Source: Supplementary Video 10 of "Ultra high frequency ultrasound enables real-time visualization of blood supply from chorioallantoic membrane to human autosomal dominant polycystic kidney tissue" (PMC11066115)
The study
The authors graft human polycystic kidney tissue onto the chorioallantoic membrane (CAM), the vessel-rich breathing membrane of the chick embryo in a fertilised egg, and test ultrasound as a way to follow blood vessels and blood flow there.

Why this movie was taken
It is one of three clips comparing transducers of different frequency on CAM vessels (71, 46 and 22 MHz). This is the 46 MHz clip (UHF48 transducer). The on-screen "30 MHz" matches its stated central frequency; "Ei 70 mhz" is only the study name. No graft or treatment is mentioned for this clip. It is a single greyscale B-mode panel without dye or contrast agent: brightness is echo strength, and moving speckles within vessels are attributed to nucleated chick red blood cells. Saline was placed on the CAM for imaging. The right-hand scale gives depth in mm (1 to 14); the bottom bar counts 192 recorded frames. No clock is shown; clips in the study were generally 6 s long. No structures are labelled.

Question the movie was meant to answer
How well can CAM vessels and the blood moving in them be seen at this frequency?

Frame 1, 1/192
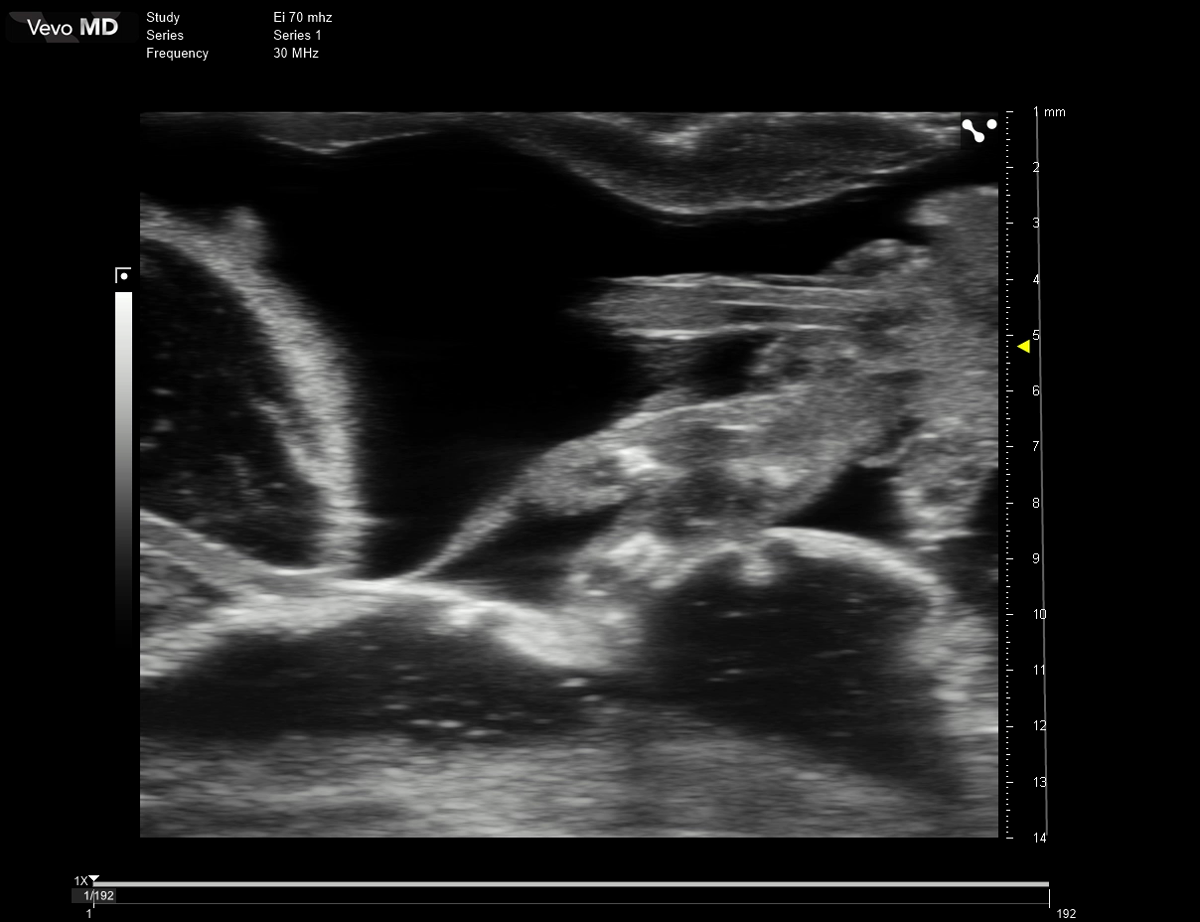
The chorioallantoic membrane (CAM) is the embryo's breathing organ. The embryonic heart pumps oxygen-poor blood through allantoic arteries into a dense capillary sheet under the shell, and veins return it oxygenated. Chick red cells keep their nuclei and, in the study's interpretation, scatter enough ultrasound to appear as moving speckle without contrast agent. The clip tests whether 46 MHz ultrasound can resolve those vessels and their flow while reaching deep enough to show what lies beneath.

The membrane across the top, about 1 to 3 mm deep, is probably the CAM. It thickens into a lens-shaped, finely speckled compartment bounded by thin bright walls. A large vessel cut obliquely is possible, but the lens is about 1.7 mm thick and several millimetres wide, whereas the CAM vessels the authors mark in another clip are only about 0.3 to 0.5 mm across, so stromal tissue fits at least as well. Beneath it, echo-free space indicates fluid with few scatterers, probably allantoic or amniotic. Solid, layered tissue projects into this fluid and is probably embryo, with parallel interfaces that could belong to a limb or a large vessel. The rounded, thick-walled compartment opposite and the deep chambers under bright boundaries hold scattered particles; yolk or embryonic cavities are possible, and particles alone do not make them vessels. Flow and heartbeat cannot be judged until later frames show movement.

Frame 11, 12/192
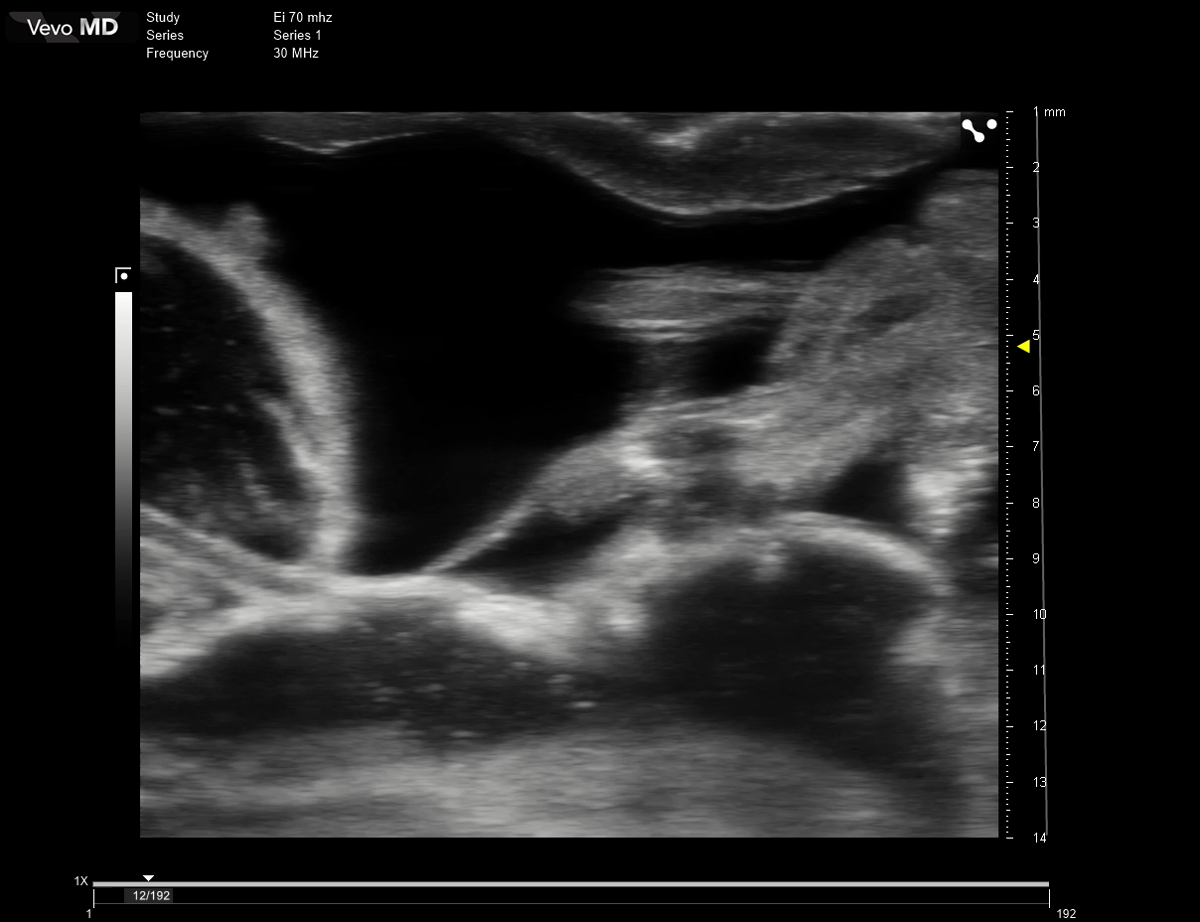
A different part of the embryo enters the imaging plane almost at once, while the membrane above it stays in place. Up to recorded frame 11 the solid tissue shifts by at most about 0.3 mm: a small ring with a dark centre emerges within the projection, and a dark cleft behind it widens, so the anatomy is drifting slowly through the plane. Then, in one recorded frame (about 30 ms if the clip lasts 6 s), the tissue at the base of the layered band is replaced by a lobe with a dark core and smoother tissue beside it. The band and the roof of the dome lie about 0.2 mm higher, and their fine layering smears.

The presumed CAM does not shift, which argues against a simple jolt to the probe or egg. A small change of section would fit, and so would a movement of the embryo, driven by its spinal circuits or by contraction of amniotic smooth muscle; this step cannot tell them apart.

Before the jump, the fine speckle inside the lens-shaped compartment stays fixed, while particles in the deep and opposite fluid compartments rearrange from frame to frame. Flowing blood should renew its speckle, so the compartment is more likely membrane stroma than a perfused vessel; stagnant or very slow blood is not excluded.

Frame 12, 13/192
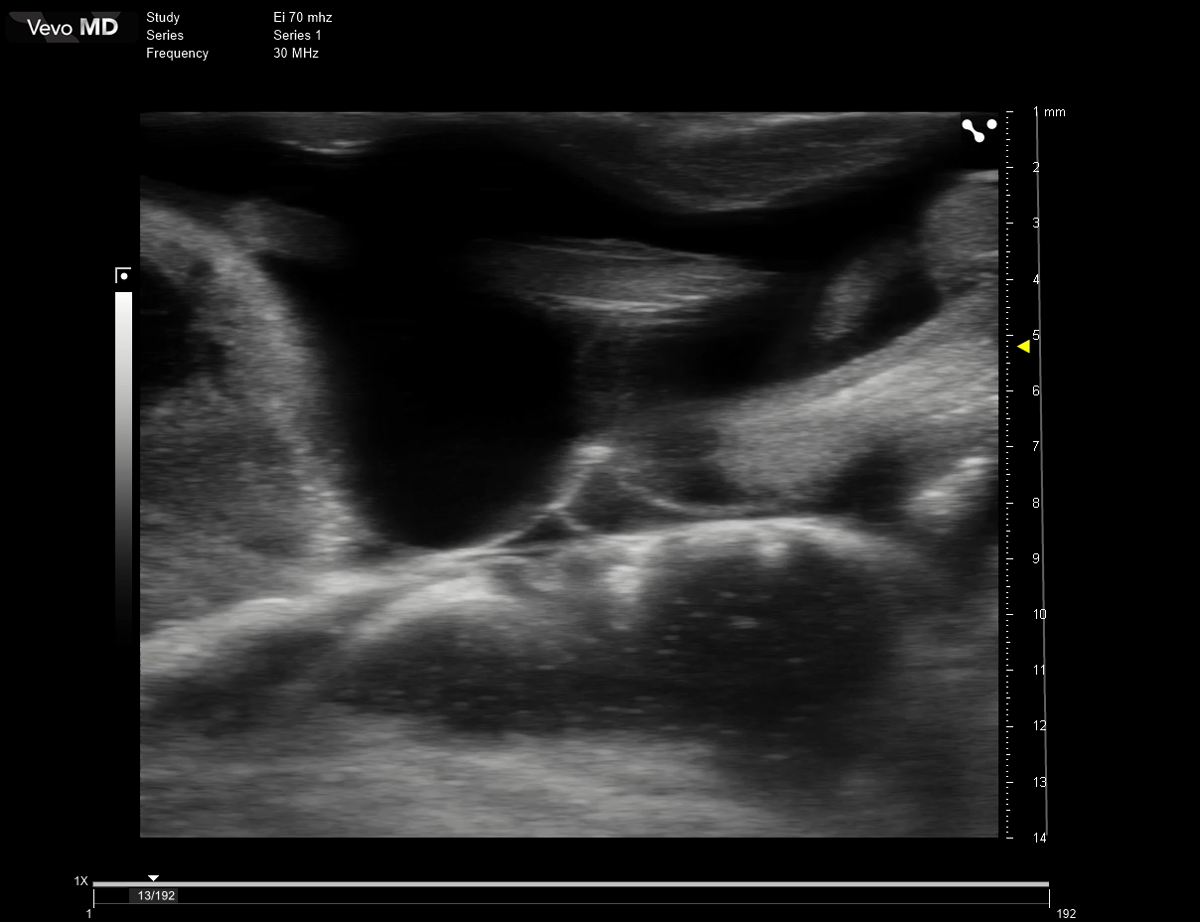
The embryo and its sacs are now cut at a clearly different level, within one recorded frame (about 30 ms if the clip lasts 6 s). The layered band shrinks to a free-floating lens of tissue, and the mass at its base gives way to a smooth oblique band and a separate small island, perhaps a limb cut at a new level. The rounded compartment opposite now shows mostly solid speckle; it cannot have filled that fast, so the plane has probably met its wall or a different part, and its earlier fluid core says little about what it is.

Thin membranes now tent up from the deep dome, perhaps amnion or yolk sac drawn toward the embryo. The dome's cap stays within about 0.2 mm, but the CAM loses a bright internal echo and its interior changes too. Replacement at nearly every depth fits a shift of the imaging plane better than a jerk confined to the embryo, although embryonic movement may contribute. Blood flow remains undemonstrated.

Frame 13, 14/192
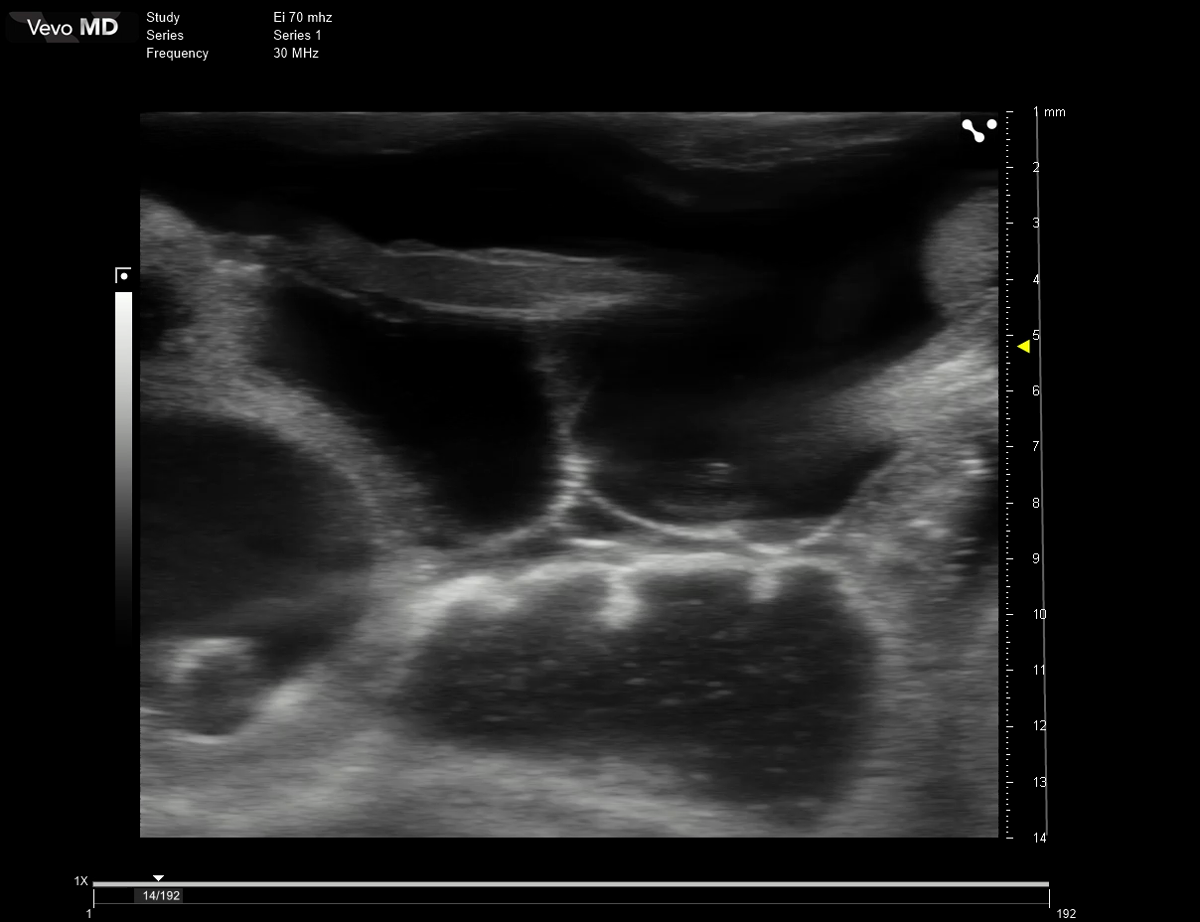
The imaging plane cuts yet another level of the egg's contents. In one recorded frame the CAM's lens-shaped compartment shrinks to a shallow remnant while every deeper structure is also replaced. That favours probe or whole-egg movement, or skipped frames, over local movement of the embryo.

This section shows how the parts connect. The layered band reaches the rounded tissue beside it, and a thin, branching membrane links its underside to the deep roof, separating echo-free fluid from faintly echogenic fluid. Amnion or allantois dividing two fluid sacs would fit. The rounded compartment contains a smooth dark cavity with a bright-edged body inside, perhaps an eye or another embryonic cavity.

Bright ridges hang from the deep roof into particle-rich contents. Yolk-sac folds reaching into yolk are plausible, a trabeculated heart less certainly. With the plane changing, particle positions cannot reveal blood flow.

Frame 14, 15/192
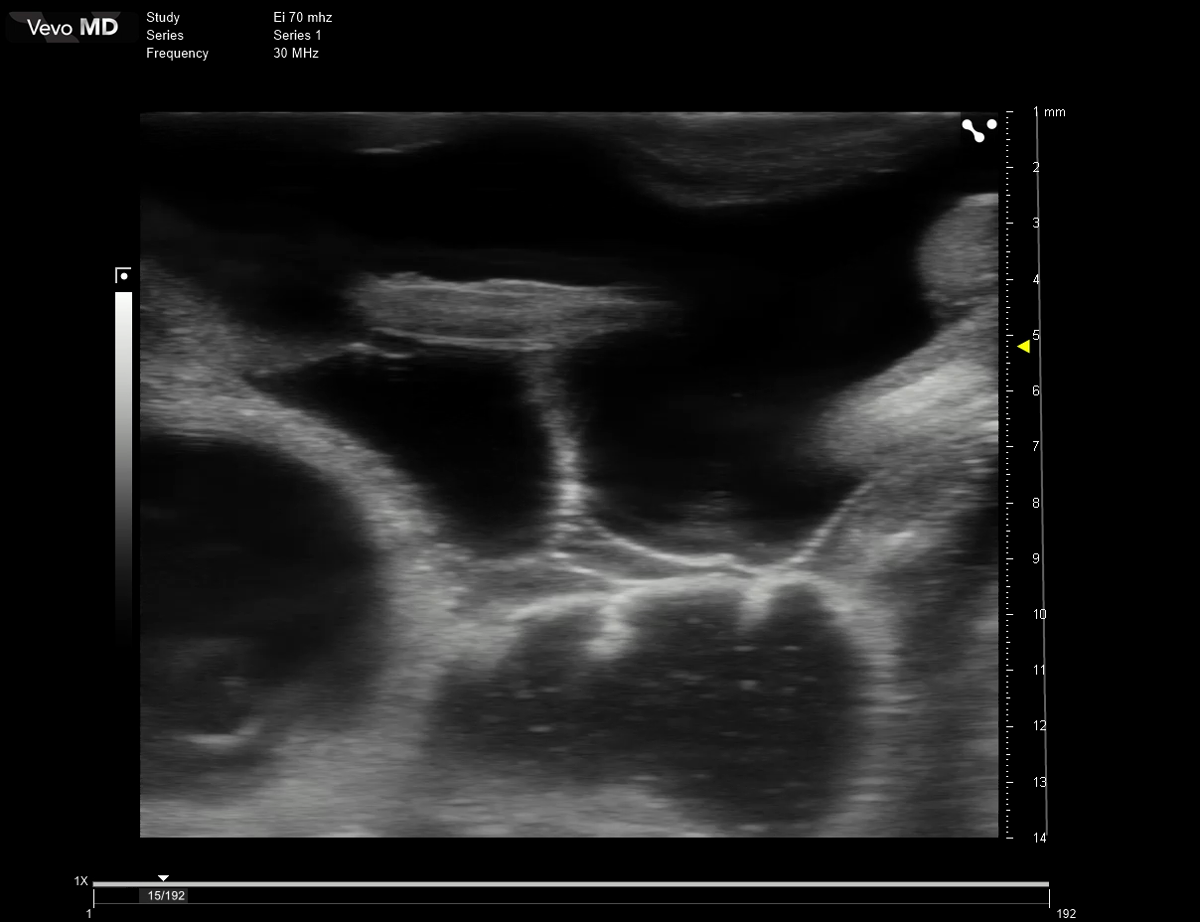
The embryo and its membranes appear to sink together away from the CAM, and this time the parts keep their identity. The layered band and the larger ridge lie about 0.5 mm deeper, the deep roof and the second ridge about 0.35 mm, with the ridges still similarly spaced. The knob of tissue on the opposite side does not deepen, so a uniform shift of probe or egg cannot explain everything; embryonic movement, amniotic contraction or a tilting plane could contribute.

The band now ends bluntly, joined to the rounded tissue only by a thin membrane, probably because the section misses their thicker junction. The body inside the rounded cavity fades to an arc, as expected if it leaves the plane; an eye remains a guess. Haze beyond the membrane has largely cleared, so my claim of two different fluids is weaker.

The CAM compartment bulges again to about 2.7 mm depth. One frame cannot separate vessel pulsation from resectioning, and blood flow remains undemonstrated.

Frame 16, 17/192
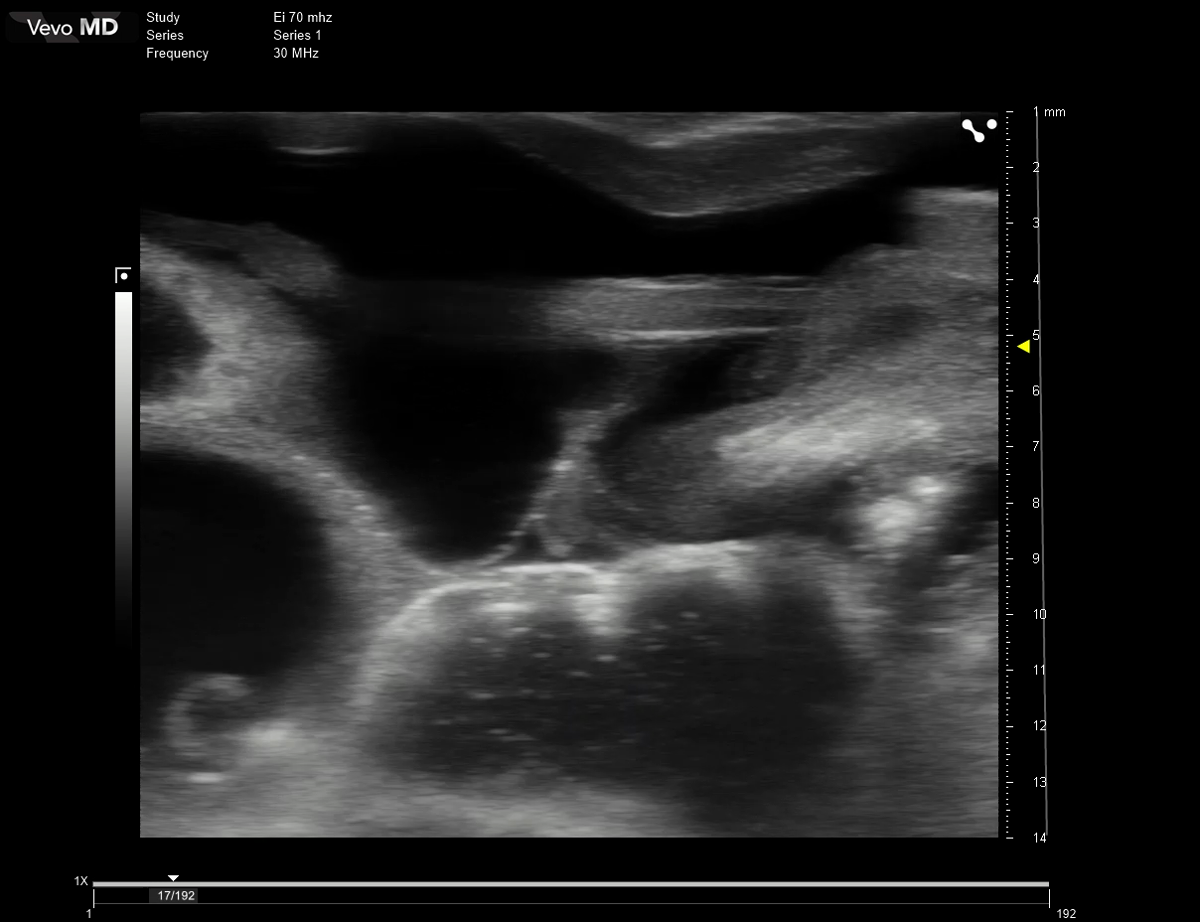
The embryo and its membranes are most likely being sectioned at successive levels, rather than truly moving this fast. A tapering, speckled mass grows across the fluid over both frames until it abuts the connecting membrane, which tilts and narrows at the top. If the mass had physically pushed in, its surroundings should shift too, yet the larger ridge under the deep roof keeps nearly the same lateral position. This weakens my reading at frame 15 that the parts were sinking together, though real embryonic movement may be superimposed.

The ridge's persistence across sections suggests a fold running through the slices, modestly favouring folded yolk sac, whose lining absorbs yolk, over heart muscle. Within the opposite cavity, the faint arc becomes a bright-rimmed ring; a lens in an eye is possible but unproven.

The CAM compartment deepens slightly, to about 2.8 mm, and an internal boundary becomes clear, perhaps a vessel wall. With the section changing, neither vessel pulsation nor blood flow can be inferred.

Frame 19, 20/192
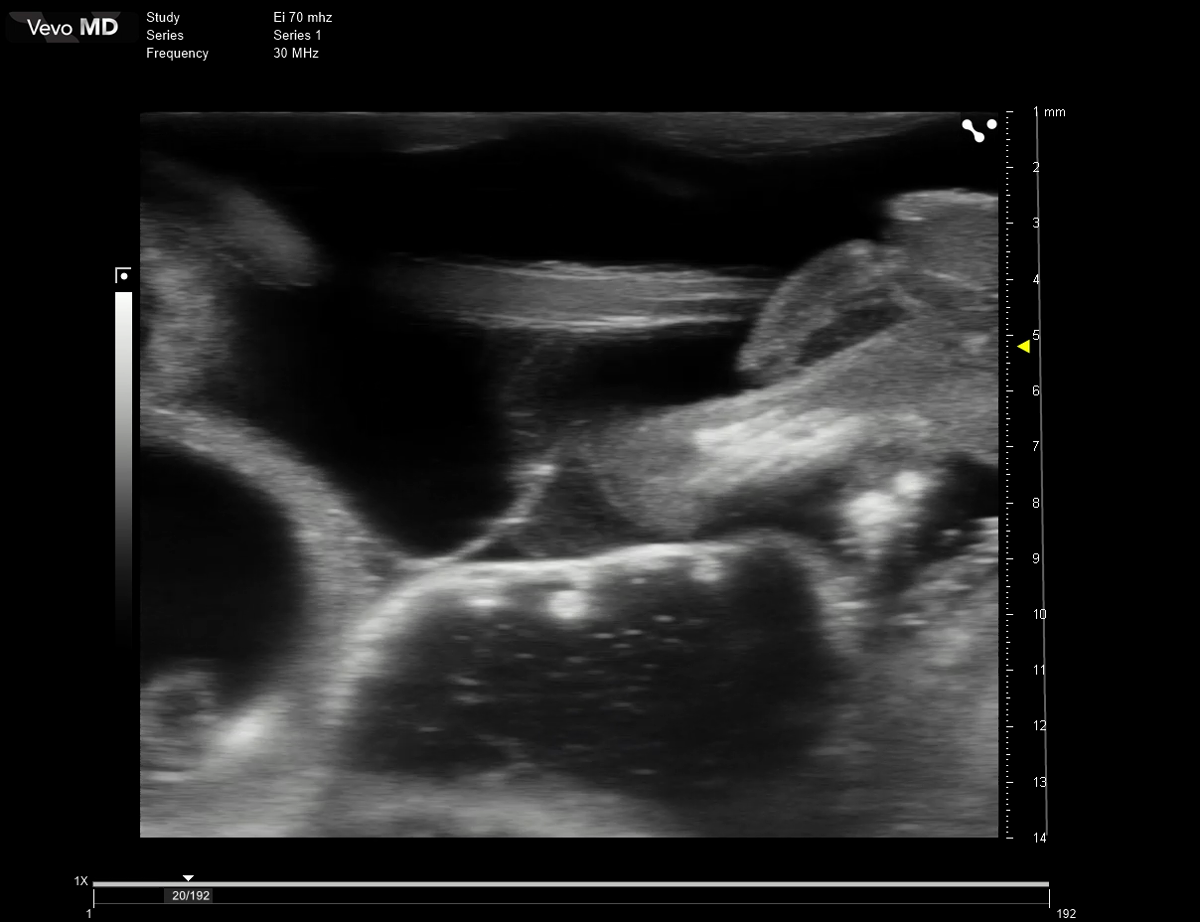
The embryo and its membranes are still being cut at new levels, but the change slows: most of it falls in the first two recorded frames, and the last two nearly match. The CAM's lens-shaped compartment shrinks to a faint remnant while the deep roof stays near 9 mm, so a missed section is far likelier than a large vessel emptying within about 0.1 s.

The tissue beside the band resolves into a rounded lobe with a dark elongated core, above a mass with bright parallel streaks. Embryonic limb tissue, with weakly reflecting cartilage and fibrous muscle, would fit but is a guess. The layered band now has two parallel walls about 1 mm apart, consistent with a lengthwise-cut allantoic vessel or a slender body part.

A fluid pocket separates the mass from the connecting membrane, so their contact at frame 17 was section-dependent. The larger ridge becomes a compact, echo-dense knob, compatible with a yolk-sac fold or vessel cut across. Blood flow is still not demonstrated.

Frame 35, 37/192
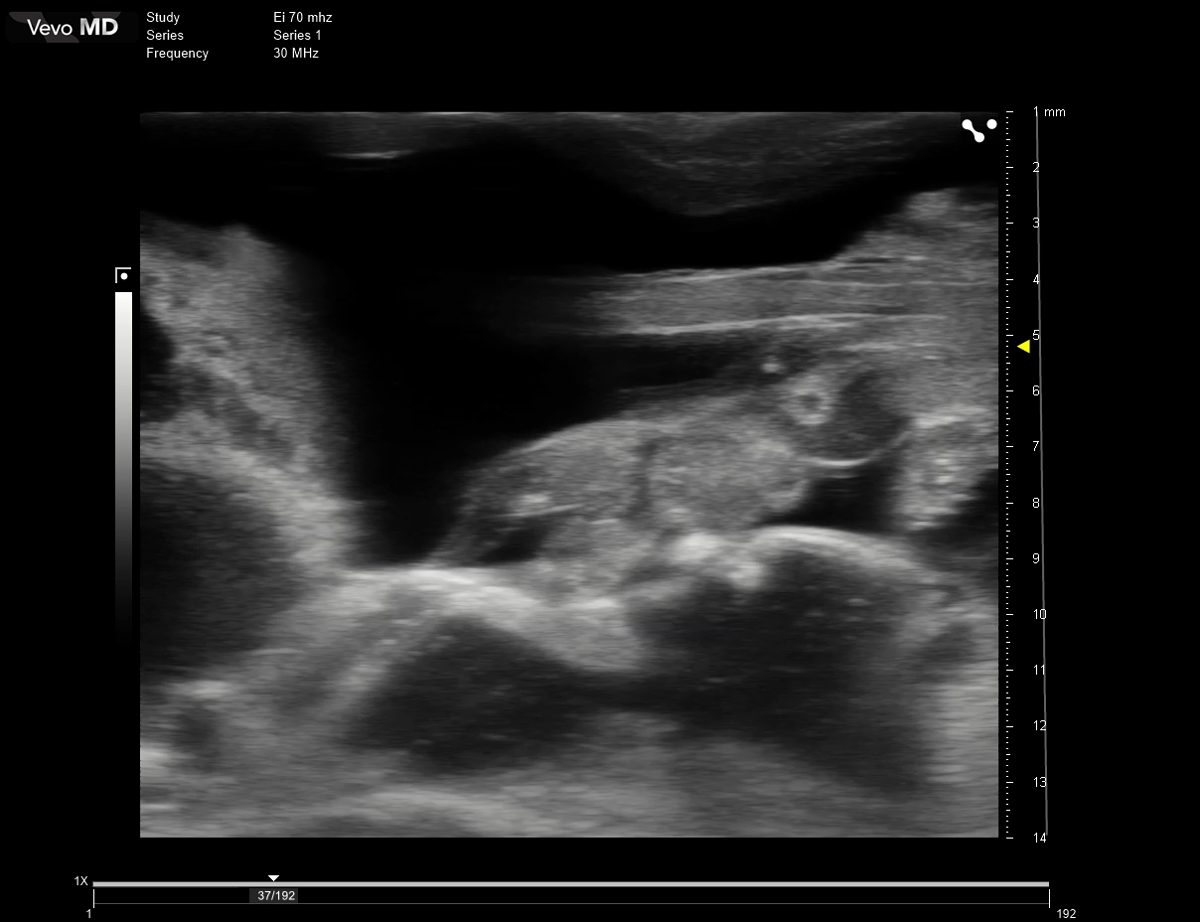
The embryo and its membranes are seen at nearly one level until about recorded frame 34, then the section moves back toward the opening level by frame 37. In the quiet phase the deep roof and its knobs slide about 0.3 mm sideways, while the layered band shifts only about 0.1 mm. The streaked tissue mass pulls back from the connecting membrane, then its tip closes on it again while a dark spot appears near that tip. Slow embryonic movement is possible, though slight tilting of the section would also do this.

Particles under the roof rearrange while the roof keeps its texture, so they move independently of it. The chamber is millimetres wide, so suspended yolk is likelier than vessel blood.

The jump then partly reverses the earlier change of level: the layered band again runs into tissue on one side, the roof regains a valley, and the CAM compartment is back at 2.8 mm, so its earlier disappearance was not emptying. Anatomy that returns this way points to a plane swept to and fro rather than to tissue being rearranged. The embryonic tissue is now lobed, with a thick-walled small ring beside a dark, bright-rimmed body. Gut or a vessel cut across is a guess. The roof's valley supports a folded yolk sac. CAM flow remains undemonstrated.

